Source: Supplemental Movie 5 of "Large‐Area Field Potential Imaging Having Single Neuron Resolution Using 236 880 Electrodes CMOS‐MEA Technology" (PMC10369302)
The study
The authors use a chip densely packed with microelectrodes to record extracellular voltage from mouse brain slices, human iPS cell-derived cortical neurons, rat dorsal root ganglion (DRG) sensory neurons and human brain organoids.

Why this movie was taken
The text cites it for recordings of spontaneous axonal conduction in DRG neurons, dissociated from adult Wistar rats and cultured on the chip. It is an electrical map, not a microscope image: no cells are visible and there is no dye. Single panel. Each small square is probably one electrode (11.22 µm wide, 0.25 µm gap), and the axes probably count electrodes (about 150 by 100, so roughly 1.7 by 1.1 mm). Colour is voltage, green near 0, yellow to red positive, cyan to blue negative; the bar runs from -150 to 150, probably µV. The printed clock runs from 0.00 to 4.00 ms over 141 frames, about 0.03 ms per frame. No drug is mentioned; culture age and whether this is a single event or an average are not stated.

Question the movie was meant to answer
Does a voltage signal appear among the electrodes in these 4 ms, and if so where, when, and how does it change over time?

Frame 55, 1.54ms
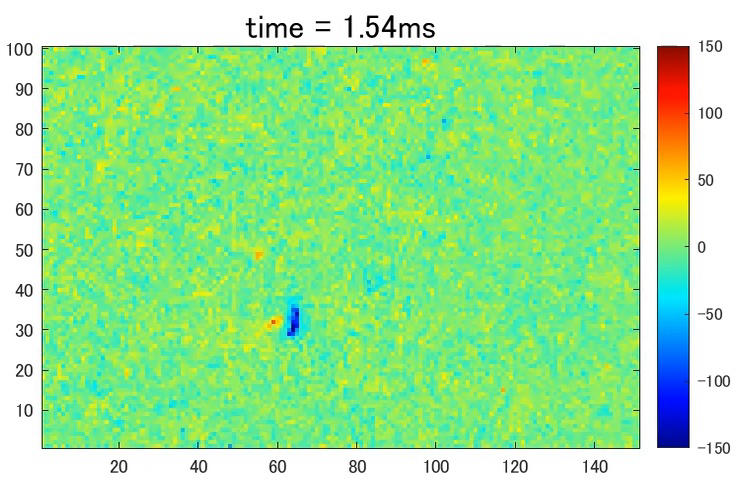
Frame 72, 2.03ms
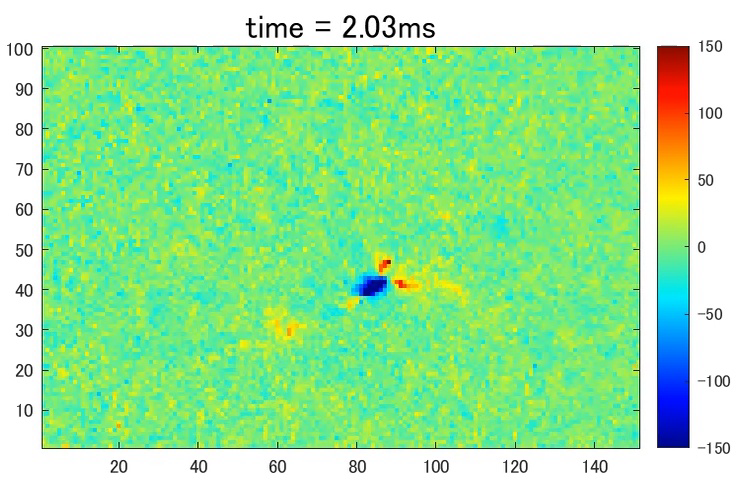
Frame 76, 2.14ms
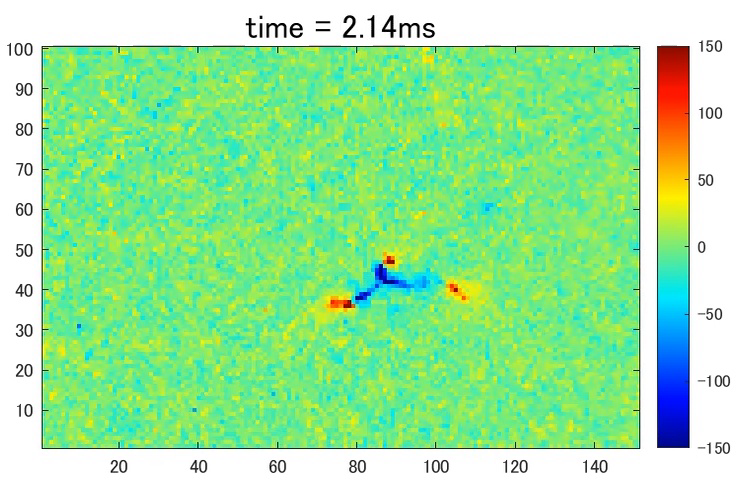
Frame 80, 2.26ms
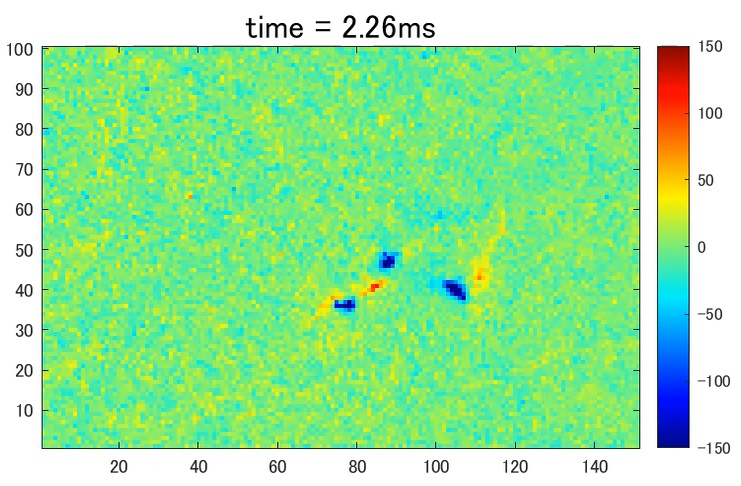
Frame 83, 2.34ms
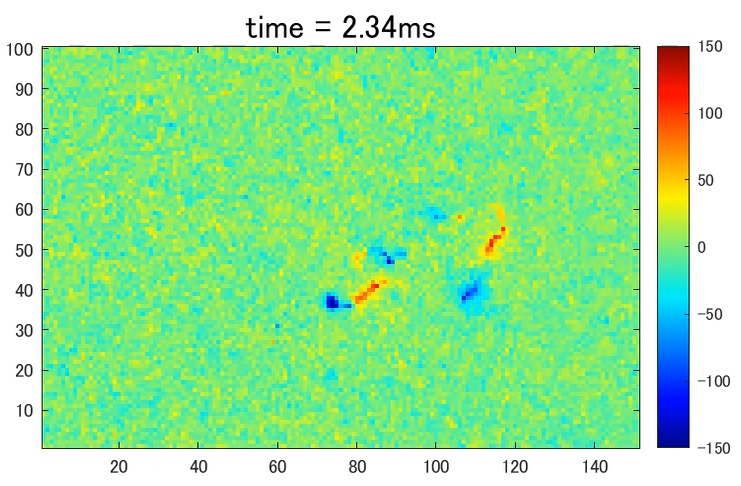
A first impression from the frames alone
Each site runs a nearly time-symmetric sequence: faint negative, positive, sink, positive, weak negative. Seen: a faint negative spot runs the later spike route, reaching the first-fork region at 1.54-1.60 ms, the last bend at 2.03-2.06 ms and the stretch toward the second fork at 2.26-2.57 ms, each about 0.5 ms before the main sink. The second-fork junction is positive before firing, then sink, then positive, then weakly negative at 3.40-3.54 ms, about 0.6 ms after firing. Established: local-circuit conduction predicts positive-negative-positive, but not readily a weak sink half a millisecond ahead on unfired membrane. Inference: zero-phase (non-causal) filtering or spike-triggered averaging could create the outer lobes and inflate the 'charging' and 'repolarization' phases. One caution is that no matching forerunner is obvious at the presumed soma near 0.11 ms, although its sink is among the strongest. A weak signal from an adjacent faster fibre in the same bundle is an alternative. This affects how every positive patch should be read.

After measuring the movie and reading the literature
Ghost dip before nerve spike: mostly filter artefact
In one recorded nerve impulse, a faint negative dip appears half a millisecond before the main signal at most sites on the later route, and about two thirds of it is what an undocumented baseline subtraction using later samples would create; the remaining third is unexplained.

First, the limits. This is one impulse in one movie; no raw trace exists to test the cause directly, and the filter described below is inferred. It accounts for about two thirds of the effect, not all.

What is seen: as the impulse runs along the branching axon, a faint negative dip precedes the main sink by 0.49-0.54 ms in 9 of 9 later-route sections, at 170 of 229 individual sites. It is weak at the soma and the first two outgoing stretches, and unreadable in two sections crossed twice. A late negative is clear in only 5 of 9 sections. So "each site" is too broad.

What points to processing: electrodes far from any spike carry noise with a three-frame triangle, a deepening trough and an abrupt return to zero at 17 frames. A centred baseline of 31 frames reproduces this; the filter in the Methods does not. Spikes independently pick 31 frames when their outer lobes are predicted from their cores. The lead changes by only two frames although local speed differs severalfold (branch speeds are rough). Depth follows the prediction with slope .97. A future-only baseline explains the early lobe equally well but not the late one.

What speaks against a complete explanation: the prediction gives -3.7 of -5.6 and misses a small positive bump at -0.74 ms. I first took filter inversion as showing that the dip vanishes. A synthetic control shows that inversion reads a true zero as slightly positive, and results depend on regularization; corrected for this, roughly -2 may remain. At the second fork only two traces were unclipped, and they did not fit. Depth tracks the sink only weakly. An imperfect filter model, a distant part of the axon or a neighbour fibre could supply the remainder; I cannot separate these.

The soma shows near-flat positive plateaus on both sides of its huge sink, as baseline subtraction would give, but with edges one or two frames too near and centres clipped. Reading slow charging or repolarization from them is unsafe; that is inference.

Movie 3, the only comparable movie, shows no such dip, but it differs in sampling, polarity and processing, so this is weak support.

The paper neither plots the forerunner nor describes this filter; Figures 7-10 and the supplement were checked. That filters distort spike phases is established. This is mainly a processing artefact, useful as a caution: trust the sharp positive-negative core, not lobes half a millisecond away.

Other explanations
- Future-only baseline (still non-causal): about 8%, inside the 85%. Predicts the early lobe equally well (R2 .71 at 15 frames) but no late lobe, and fits noise worse.
- True early inward current, passive effect, or field from another part of the axon: about 6%. For: the unpredicted third and the +3.5 bump. Against: fixed lead, scaling with prediction, none in Movie 3.
- Adjacent faster fibre: about 4%. For: a faint signal on the same route. Against: lead does not grow along the route. A fibre of equal speed firing earlier is not excluded by that.
- Spike-triggered averaging alone: about 2%. Quiet SD is 7-9 against chip noise 9.4 µV, so averaging over many events is unlikely; the number of events is not stated.
- Documented 100-3000 Hz filter: about 2%. Noise SSE .89 causal and 2.01 zero-phase, worse than .28 for no high-pass.
- Colour decoding or compression: about 1%. A control lag shows no such excess.

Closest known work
Nearest opened: PMC5373639 (passages): filters distort extracellular spike shape, and it defines zero-phase and non-causal filters. Same: spike phases altered by filtering. Differs: nonlinear-phase filters, with zero-phase as the correction.
- PMC5250656 (passages): a high-pass filter creates a false positive lobe in spike-triggered LFP. Differs: after the event, hundreds of ms.
- PMC3391960 (passages): filter ringing and non-causality smear onset times in EEG.
- PMC9058065 (passages): rat DRG axons on a high-density array, spike-triggered averaging; no forerunner in the passages read.
- PMC12392918 (passages): same chip family, organoids; zero-phase FIR for bands; no axonal forerunner in the passages read.
- PMC3831546 (abstract opening only): triphasic axonal spikes.
Left as new: only the diagnosis that this particular movie carries such a filter; no new biology.

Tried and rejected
- Past-only, documented band-pass and Gaussian baselines: worse fits. Double-pass boxes match the lobes as well or better but the noise clearly worse.
- Outlier-triggered averages and third-order asymmetry gave no direction.
- Inversion as proof that the forerunner vanishes: withdrawn after the synthetic control, which also returned a real bump when one was planted.
- Lead versus speed: rho=.60, P=.09, n=9; depth versus clipped positive area: rho=-.65, P=.06, n=9. Neither is decisive, but the lead changes by only two frames.
- Depth versus sink size is weak (r=.26), versus pre-spike positive area r=-.36, so the first reader's 'scales with the main sink' is only weakly met. Leads to sink onset vary more (10-90%: 0.31-0.49 ms, 137 pixels).
- The held-out test has only 2 unsaturated traces at the second fork, where it failed (lead 0.74 seen, 0.49 predicted).

